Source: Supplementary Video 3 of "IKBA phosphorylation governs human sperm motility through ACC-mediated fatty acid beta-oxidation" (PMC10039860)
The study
The authors ask whether IKBA, an inhibitory protein of the NF-κB pathway, has a role in mature human sperm, which do not transcribe or translate genes. They use Bay117082, an inhibitor of IKBA phosphorylation, and measure swimming by computer-assisted sperm analysis (CASA).

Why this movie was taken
It is one of a pair, with and without Bay117082, showing live human sperm with a relatively high starting curvilinear velocity (VCL, speed along the actual path), after 10 min in BWW medium. Which member of the pair this is remains unsure: the supplementary file list says BWW medium alone, but the supplementary legend says with Bay117082 (25 µM is the usual dose in the paper). Single panel, 640 by 368 pixels, 258 frames; sperm appear bright on a dark grey background. No fluorescent marker is mentioned. No clock or scale bar is visible in the first and last frames; frame interval, scale and imaging mode are not stated.

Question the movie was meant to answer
How do sperm with a high starting VCL swim in this condition, in speed and in shape of path, for comparison with the other member of the pair?

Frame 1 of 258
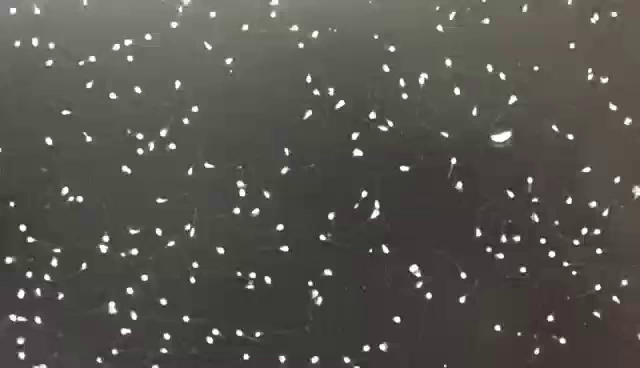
These are mature human sperm, each a compact head carrying silenced, tightly packed DNA, a midpiece packed with mitochondria, and a long flagellum. In the flagellum, dynein motors burn ATP to slide microtubule doublets against one another, and the axoneme turns that sliding into travelling bends that push the cell forward. Calcium, bicarbonate-driven cAMP and protein phosphorylation tune the beat, and the side-to-side swing of the head makes the curvilinear path longer than the net track.

In other cells, phosphorylation marks IKBA for destruction and releases NF-κB to switch on genes. Sperm do not transcribe genes, so any effect of blocking this step within 10 min would have to act on existing proteins, though Bay117082 also reacts with other targets. Whether it is present here is unresolved.

The population is dense and well dispersed: well over a hundred heads, mostly single with a few close pairs, point in many directions, so there is no widespread agglutination and no shared heading. Heads stand out strongly, while only a few thin flagella are visible, some gently curved; the others are probably too faint to resolve rather than absent. One frame cannot show which cells are swimming, or how fast.

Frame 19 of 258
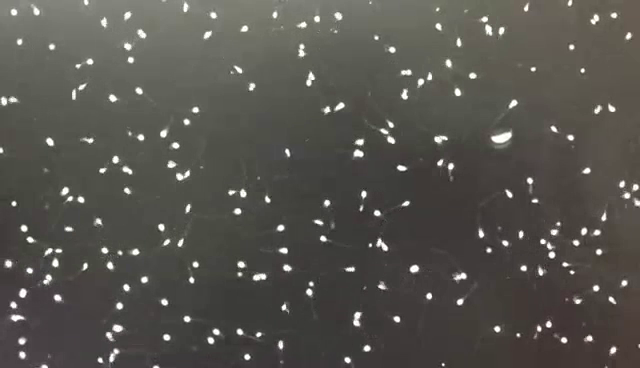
The population divides into sperm that are swimming, roughly a third of about 210 heads, and sperm that hold their place. Many heads have moved several head lengths on separate headings while close neighbours stayed put, so flagellar propulsion, not fluid flow, is moving them. The swimmers probably have enough ATP to keep dynein-driven bends running down the tail. One isolated sperm advances along a fairly straight, gently bending path, covering roughly similar distances step by step; another creeps forward with its flagellum trailing behind. A different pattern appears near the edge of the field, where one sperm swims in a tight circle, completing a loop only about two head lengths across in some 12 frames and then starting again. A persistently one-sided beat, or a tail held at the glass, could keep it turning.

Among the stationary cells, some are probably dead or immotile. Others, such as the sperm beside the large bright crescent, shift only slightly with the tail visible and may be tethered to the glass. Swimmers pass close to other heads and separate again, so these pairs are mostly passing encounters. Without a frame interval or scale, VCL cannot be calculated, and this behaviour does not reveal whether Bay117082 is present.

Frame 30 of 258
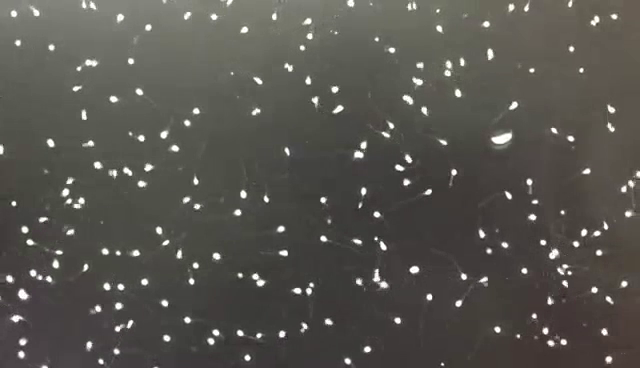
The same split persists, with the swimmers keeping up progressive movement. In the left half, two sperm whose heads were touching part in opposite directions: one swims several head lengths away, while the other makes a much shorter shift the other way. Their separation supports a chance collision rather than adhesion, and opposing movement so close together again rules out drift. Another swimmer nearby advances steadily through a cluster of stationary heads along a gently bending path.

Speed varies between cells: the sperm with the long trailing flagellum still moves forward, but covers less ground than the faster of the parting pair. Such differences probably reflect beat frequency, bend amplitude or drag near the glass. Several swimmers' heads look alternately rounded and elongated, while most stationary heads keep their outline; the flattened heads are probably rolling as the flagellum beats, although motion blur could contribute. The sperm beside the crescent still holds its place. I see no population-wide slowing or shift to flailing, and treatment remains unidentifiable.

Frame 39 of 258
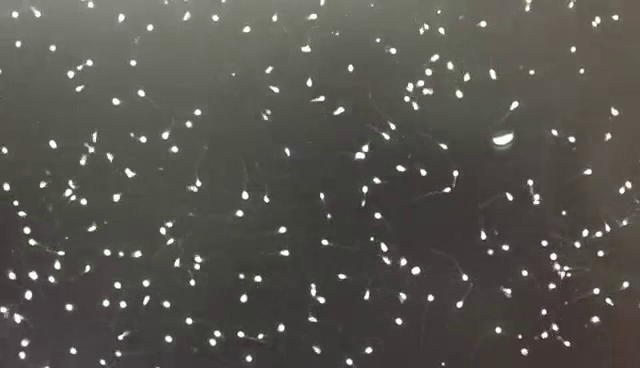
The motile fraction keeps swimming progressively, with clear differences in pace between neighbours. In the left half, two sperm with adjacent heads diverge: one covers about four to five head lengths toward a stationary pair, while the other travels less than half as far and ends beside a stationary sperm. Below them, another advances in fairly even steps along a gentle curve, suggesting sustained flagellar thrust rather than bursts. The sperm with the long trailing tail still creeps forward, now reaching a stationary cell's flagellum. These new contacts come from swimmers converging on stationary cells; whether they adhere is not yet clear.

Several stationary sperm keep their flagella in nearly the same shape, including one with a curved tail, so their axonemes are probably not generating bends. Fast swimmers' tails are harder to see, perhaps because beating blurs them; faintness alone may not explain the missing flagella. The sperm near the edge of the field keeps looping in its tight circle, so its turning is sustained, but it is the exception: the other followed swimmers neither circle nor flail.

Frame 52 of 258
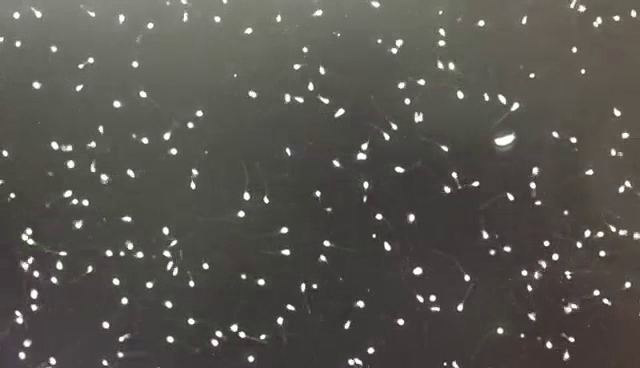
The motile sperm keep up mostly progressive swimming. In the left half, one approaches three stationary heads, skirts them and swims on, covering about six head lengths on a bending path. Nearby swimmers hold straighter, fairly even courses of about five head lengths. Steady flagellar beating probably drives these runs. The bend near the stationary heads could reflect a hydrodynamic interaction, or simply an asymmetric beat. Asymmetry is the likelier cause for a sperm above the middle, which turns through about half a circle nearly four head lengths across without touching another cell. In mouse sperm, an asymmetric beat produces circular paths when the cell does not roll (PMC4354980).

The sperm with the long trailing tail now appears to have moved past the stationary cell it had reached, which argues against firm adhesion. One pair is different: a sperm swings from beside a nearly stationary head to its far side and remains within about a head length throughout. Its flagellum probably still generates thrust while it is briefly tethered, entangled or hydrodynamically trapped. That local turning is not clear hyperactivation, and I see no population-wide change in speed or path.

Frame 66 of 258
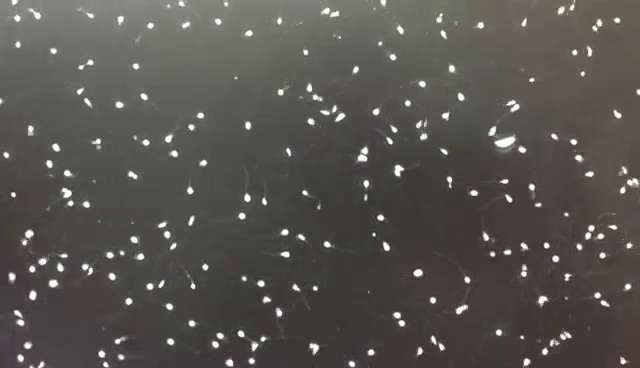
Most motile sperm keep swimming progressively, and crowding still does not trap them. In the left half, two converge until their heads overlap, then part on different headings. One of them swims down to a group of three stationary heads and now touches it. Another swimmer slides past a neighbour that holds its place and leaves on nearly the same course. Contact this brief, with little loss of pace, fits flagellar thrust exceeding any weak adhesion.

The sperm that had turned through half a circle now swings round the other half and comes back close to where the turn began, closing a loop about four head lengths across in roughly 27 frames. It moves about as fast along its path as the quicker straight swimmers, so its flagellum is vigorous; steady one-sided beating without rolling probably turns that thrust into a high curvilinear path with almost no net progress.

Pace still differs severalfold: one sperm covers roughly six or seven head lengths in fairly even steps, while others cover four to five, or only about three. The mid-speed swimmer weaves slightly, probably the head recoiling against each flagellar bend, which would raise VCL more than net progress. The two stationary sperm with long parallel tails keep nearly the same tail shape, so their axonemes are probably inactive. I see no general slowing or population-wide switch to circling.

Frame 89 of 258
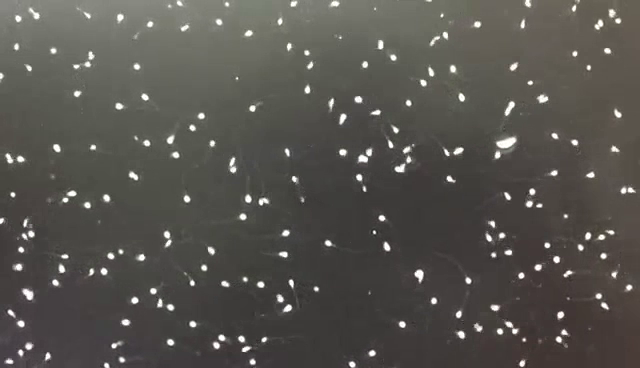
Most motile sperm still swim progressively, and the straightness of their paths is now clearer. In the right half, one swimmer threads diagonally past a pair of stationary heads, and another passes one stationary head before overlapping a larger, rounder one. Each covers roughly eight head lengths in fairly even steps with little turning. Such straight runs could reflect a nearly symmetric beat, or an asymmetric beat averaged out as the cell rolls, which in mouse sperm also gives straight paths (PMC4354980); the swimmers' alternately broad and narrow heads are compatible with rolling. This interval is longer than the last, so the greater distance need not mean faster swimming. The sperm that had closed a loop swings through another arc and passes a stationary head without sticking, so its turning persists.

The sperm with the long trailing flagellum, probably the one followed earlier, advances about six head lengths. Another swimmer crosses that tail without visibly disrupting either cell, perhaps because they swim at different depths. One sperm leaves the crescent as another reaches it, so the crescent is not a lasting trap. The stationary sperm with the curved tail keeps its shape, supporting an inactive axoneme.

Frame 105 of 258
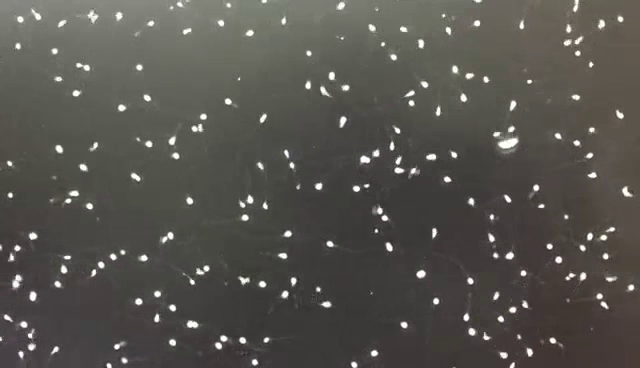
The motile sperm keep swimming progressively, and several encounters now resolve without capture. In the right half, the swimmer that overlapped the large, round head emerges and travels about five head lengths in even steps, leaving the other cell in place. Nearby, two sperm overlap head to head and then separate past each other, one going farther. Another skirts a stationary head and continues on a gently bending path for about six head lengths. Little pace is lost, so dynein-driven thrust probably outweighs any contact drag, or the cells pass at different depths.

One swimmer, trailing a visible tail, ends against a stationary pair; whether it will stick is unclear. Below the stationary curved-tail sperm, another shifts only about one head length, its tail still reaching toward that cell. It may be tethered there, with weak beating or local flow swinging it. The curved tail itself stays unchanged. I see no general slowing or shift to circling.

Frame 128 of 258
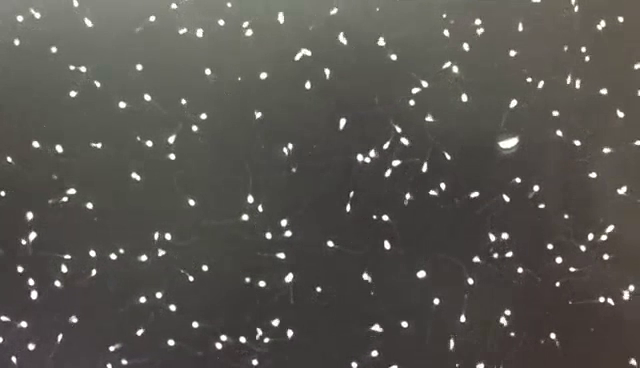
The motile sperm keep their progressive swimming at about the same pace: the faster ones cover about eight head lengths, as in the earlier interval of equal length, so I see no sign of falling ATP supply or flagellar output. In the right half, one sperm separates from a stationary head and runs nearly straight away from it. Another, on a straight diagonal, passes an oncoming swimmer without either turning back.

Path shape differs between cells. A sperm lower down follows a bending, S-like course, so its track is clearly longer than its net displacement. Its beat asymmetry may be varying, although collisions or flow near the glass could also turn it. One head and a smaller bright body move together for about three head lengths, swinging round and staying close; they may be two attached cells, or one sperm with residual cytoplasm on its tail.

The curved-tail sperm and the one below it hold their places, and the swimmers near the crescent have left.

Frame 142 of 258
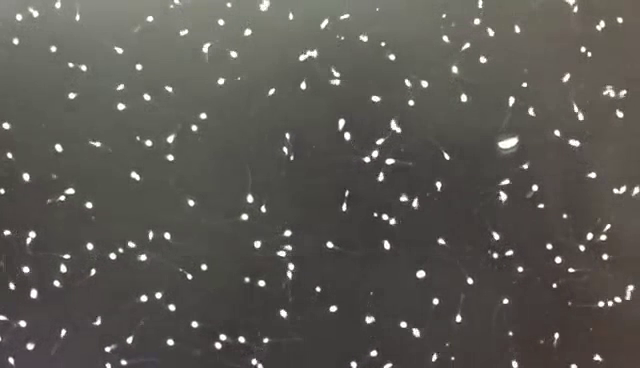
The motile sperm keep swimming progressively even where paths meet. Near the middle, one swimmer curves around a stationary head and leaves beyond it, travelling about six head lengths while that head stays put. This turn so close to another cell fits the hydrodynamic or contact deflection suggested earlier, although an asymmetric beat could also cause it. Nearby, a sperm covers a similar distance almost straight, much as the fastest did over an earlier interval of equal length, so flagellar output is not visibly falling.

Two other swimmers overlap and part unequally: one runs about five head lengths away, the other little more than one. In contrast, two that converge from different headings move on close together, still within about two head lengths of each other. Their crossing paths may explain this without adhesion, though fluid coupling between beating tails is possible. A slower sperm ends beside a stationary head, and its fate is unclear. The curved-tail sperm remains unchanged, and I see no sustained flailing or spreading agglutination.

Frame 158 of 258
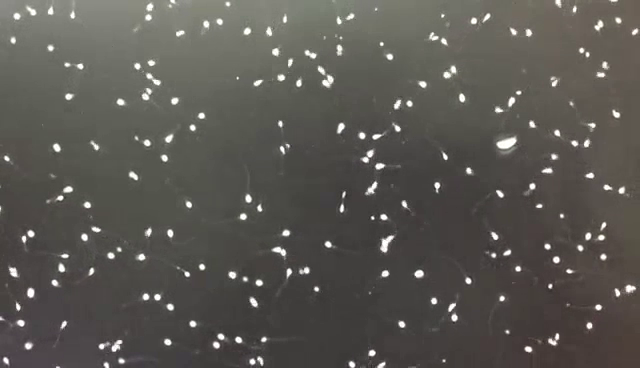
The motile sperm keep swimming progressively, and close traffic still produces mostly passing encounters. Near the middle, one swimmer overlaps an almost stationary head and leaves on its far side, while an incoming sperm runs past that same head on a nearly straight diagonal of about seven head lengths. Lower down, two swimmers on roughly opposite headings pass closely and each covers about six or seven head lengths, so their flagella keep producing thrust through the encounter. In the lower right, a row of three heads has thinned to one, which argues against lasting attachment there.

Some contacts are unresolved: one swimmer now touches a slow or stationary sperm, and three heads cluster after converging from different directions. Their crossing paths may explain this without agglutination. A sperm with a visible trailing tail creeps only one or two head lengths, probably from a weak beat or drag at the glass. The curved-tail sperm stays fixed. I see no general slowing or shift to circling.

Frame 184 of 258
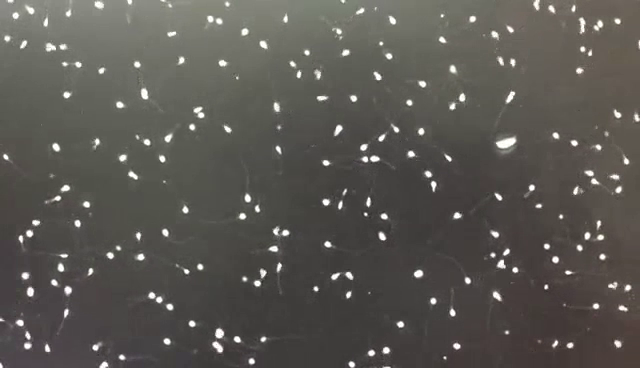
The motile sperm keep swimming progressively, and the clusters left unresolved near the middle now largely break up. In the lower one, probably the three-head cluster noted earlier, one sperm holds its place while two others leave on broadly similar headings. This separation favours crossing paths over agglutination. In the cluster above it, one sperm swims away past a stationary pair, while another shifts only one or two head lengths, so it is probably tethered or beating weakly.

The fastest swimmers cover about ten head lengths in fairly even steps, roughly the earlier pace given this longer interval, so flagellar output shows no clear decline. One crosses between the stationary groups almost straight. Another threads past a stationary group on a bending path, then passes an oncoming swimmer, and neither turns back; dynein-driven thrust apparently survives these encounters. The curved-tail sperm remains fixed. I see no switch to circling or flailing, and treatment still cannot be inferred.

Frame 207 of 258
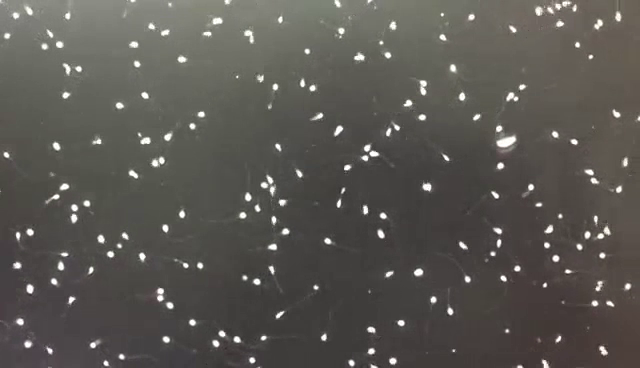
The motile sperm keep swimming progressively, and the still group near the middle again fails to hold a passing cell. One swimmer arrives from the right, brushes the lower edge of the three heads, briefly overlaps one and leaves on the far side, covering about eight head lengths while the group barely moves. Just above, another runs nearly straight for a similar distance in fairly even steps, so flagellar thrust still shows no clear decline.

One elongated sperm nearby behaves differently: it appears to curve back within about three head lengths, making little net progress. An asymmetric beat or partial tethering could do this, and one such turn does not establish hyperactivation. Below, a tailed sperm creeps only about one head length, probably from weak beating or drag. To the right, a swimmer catches up with and overlaps a sluggish cell; whether they will separate is unclear.

The curved-tail sperm stays fixed, while new heads have reached the crescent. I see no population-wide slowing.

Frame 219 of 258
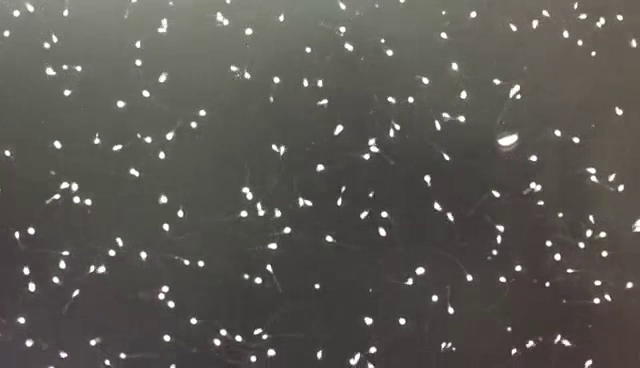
The motile sperm keep swimming progressively, and two open encounters resolve. The swimmer overlapping the sluggish cell separates from it: one sperm moves about three head lengths away and the other about one the opposite way, so they had not stuck firmly. Both sperm beside the crescent have also left. The swimmer that brushed the three-head group goes on for about four head lengths, weaving slightly, probably as its head recoils from the beat. Progress of this size fits the earlier pace for so short an interval.

The elongated sperm that seemed to curve back now rocks its long axis to and fro through more than a right angle while advancing no more than about two head lengths. This is local flailing in one cell: its flagellum probably makes large, uneven bends, or beats against a tether. One of the three grouped heads also wobbles while its neighbours stay put, so its flagellum probably still beats too. True hyperactivation remains unproven. To the left of the group, two swimmers converge and overlap, their fate unclear. The curved-tail sperm stays fixed.

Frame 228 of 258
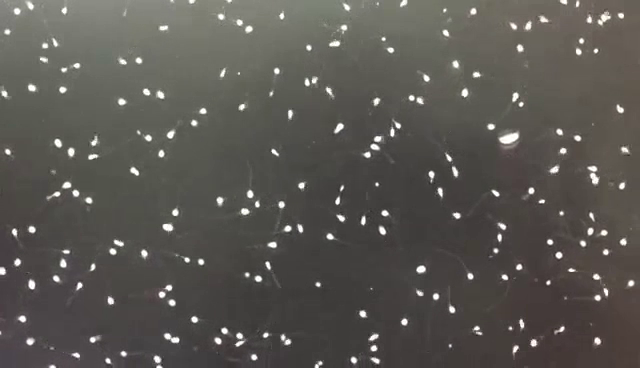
The motile sperm keep swimming progressively, and near the crescent their paths range from straight to hooked. One sperm leaves a stationary tailed cell above the crescent and runs almost straight for about five head lengths, while that cell stays put, its tail still extending toward the crescent. Another swims about four head lengths in fairly even steps and reaches the crescent's edge. Both hold a steady pace of roughly half a head length per frame, so their flagella are probably beating regularly; the straight course fits either a symmetric beat or an asymmetric one averaged out by rolling.

Below the crescent, a sperm parts from a stationary tailed head, swings round behind a straight-running neighbour and then turns away, so its track clearly exceeds its net displacement. Beat asymmetry or hydrodynamic deflection by that neighbour could cause this; a single hook does not establish hyperactivation.

To the left, two swimmers overlap, then separate, probably by crossing. To the right, one swimmer meets two stationary heads and overlaps one; whether it sticks is unclear. The curved-tail sperm stays fixed, and I see no general slowing.

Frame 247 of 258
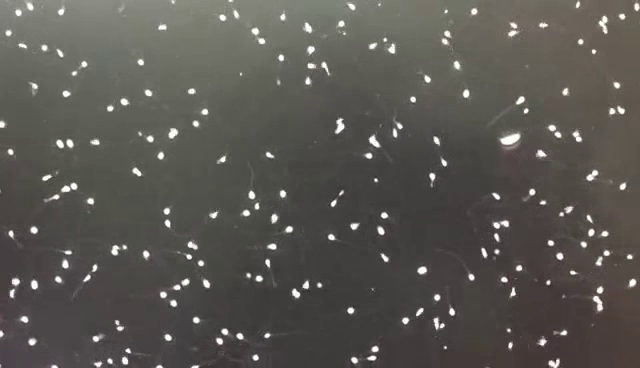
The motile sperm keep swimming progressively, and the head-on-head contact left open earlier resolves: below and to the right of the crescent, that swimmer leaves the two stationary heads and travels about five head lengths, so it had not stuck. Farther left, one sperm runs almost straight for about twelve head lengths, closely crossing a slower swimmer that covers about six before touching a stationary head. A third slips between stationary neighbours. Such even steps at very different paces suggest that flagellar output varies between cells, while each cell's own beat is steady.

Near the crescent, one sperm appears to swim away, turn back within about five head lengths and retrace its heading, so its track is several times its net displacement. An asymmetric beat or an encounter could do this; one reversal is not hyperactivation.

At the far right, swimmers from above and below gather at a stationary tailed head, their fate unclear. The curved-tail sperm stays fixed, and I see no general slowing.

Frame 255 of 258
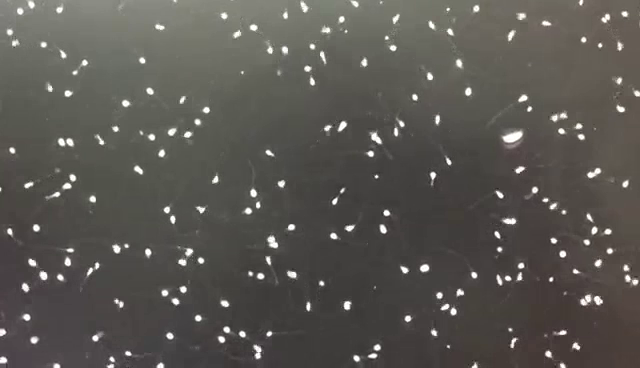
The motile sperm keep swimming progressively to nearly the end of the movie, some on curved paths. One travels about four head lengths from beside the crescent to beneath it while its long axis swings round. An asymmetric beat or steering by the nearby surface could produce that arc, but the cell is not flailing. Farther below, an elongated sperm advances steadily and almost straight for a similar distance into a group of slow or stationary heads.

The contact at the far right stays unresolved: three heads change from a stack to a row within about two head lengths. At least one flagellum probably still generates thrust, under tethering or crowding. The two touching heads below the crescent also overlap and reorient without parting, so at least one cell is probably not inert.

The curved-tail sperm remains fixed. I see no population-wide slowing or spreading agglutination; the film alone does not show whether Bay117082 was present.

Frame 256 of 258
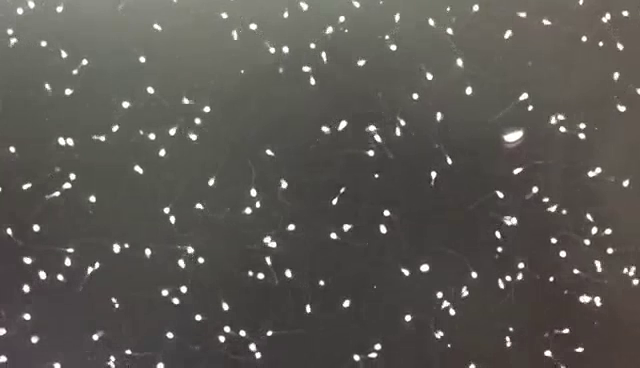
Over this single-frame step most motile sperm move about a third of a head length, and few more than two-thirds, close to the per-frame pace of earlier swimmers, so flagellar output still shows no clear decline. Meanwhile several motile heads change outline: one left of the middle goes from broad to upright with almost no travel. The flattened head probably rolls and yaws with the beat, although blur may contribute.

Tail visibility also switches. The sperm beneath the crescent now shows its flagellum trailing behind, a swimmer above the middle reveals a bent tail, and another loses sight of its own. Beating probably carries these tails in and out of focus or blur, whereas two stationary sperm nearby keep both head and tail shape. If beat phase changes this much between frames, sampling could miss some side-to-side head motion and underestimate VCL.

Two overlapping heads near the middle now appear separate, favouring a crossing. The two touching heads below the crescent remain together.

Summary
Human sperm swim when dynein, fuelled by ATP, slides microtubules in the flagellum and sends bends along it. With no gene transcription, control falls to existing proteins, calcium, cAMP and phosphorylation. At frame 1 about 210 sperm were dispersed and without a shared heading. By frame 19 they had divided into swimmers, roughly 30% of heads, and cells that held their place; opposing movements at frame 30 ruled out drift as the cause. Most swimmers kept straight, gently bending or zigzag but progressive courses. Typical progress stayed near a quarter to a third of a head length per frame from start to end, and the fastest covered about ten head lengths in frames 66 to 89 and again in 105 to 128, so flagellar output showed no clear decline. Most followed contacts ended in separation, including clusters that broke up by frame 184. A few cells turned persistently: a tightly circling sperm occupied one spot near the edge of the field from the start until about frame 240 (probably one cell, joined at times by others), another closed a loop about four head lengths wide between frames 40 and 67, and some hooked back or rocked locally (frames 207 to 247). The curved-tail stationary sperm kept its place and tail shape to frame 256, so its axoneme was probably inactive.

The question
The movie answers this largely for path shape and in relative terms for speed. Swimmers moved about 0.4 head length per frame along their path and 0.3 in net displacement, so net progress was about 70% of path length, with no decline. Circling, hooks and flailing were confined to a minority. VCL in micrometres per second cannot be calculated without scale and frame interval, and sampling could miss head swing. In the other member of the pair (Supplementary Video 4), with the same head size, path speed is similar but net speed is about half and net progress only about 40% of path length, assuming equal frame intervals. The supplement describes Bay117082 as changing forward into curvilinear movement without a significant VCL rise. By that description this movie, the more forward-moving one, is more probably BWW alone, as the file list says, and the legend probably has the pair reversed. This assignment borrows the authors' conclusion, so it cannot serve as independent proof of a drug effect.

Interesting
First, stationary sperm with unchanging tails lie among vigorous swimmers in the same medium. They could be dead, short of ATP or structurally defective. I am confident of the contrast, not its cause. A viability dye, followed by permeabilising the cells and adding Mg-ATP, would separate these possibilities.

Second, some swimmers bend around stationary heads and leave (frames 52, 142). Flow coupling or contact may steer them, which could matter in a crowded tract. My confidence is low to moderate, because asymmetric beating or chance would look similar. Turning near neighbours could be compared with turning in randomised tracks and at lower density, using fast three-dimensional imaging.

Third, a few sperm circle at full pace while most run straight (frames 1 to 67). In mouse sperm, an asymmetric beat gives straight averaged paths when the cell rolls and circular ones when it does not (PMC4354980), so loss of rolling, or a tail held at the glass, could explain the circlers here. I am sure of the circling, unsure of the cause. If a treatment makes paths more curved at unchanged VCL, reduced rolling or increased asymmetry would be worth testing. High-speed flagellar imaging with a calcium dye, with and without CatSper inhibition, on non-adhesive glass, would distinguish these. Bay117082 itself needs care as a tool: it can block IKBA phosphorylation by inactivating ubiquitin enzymes rather than the IKBA kinases (PMC3685219).

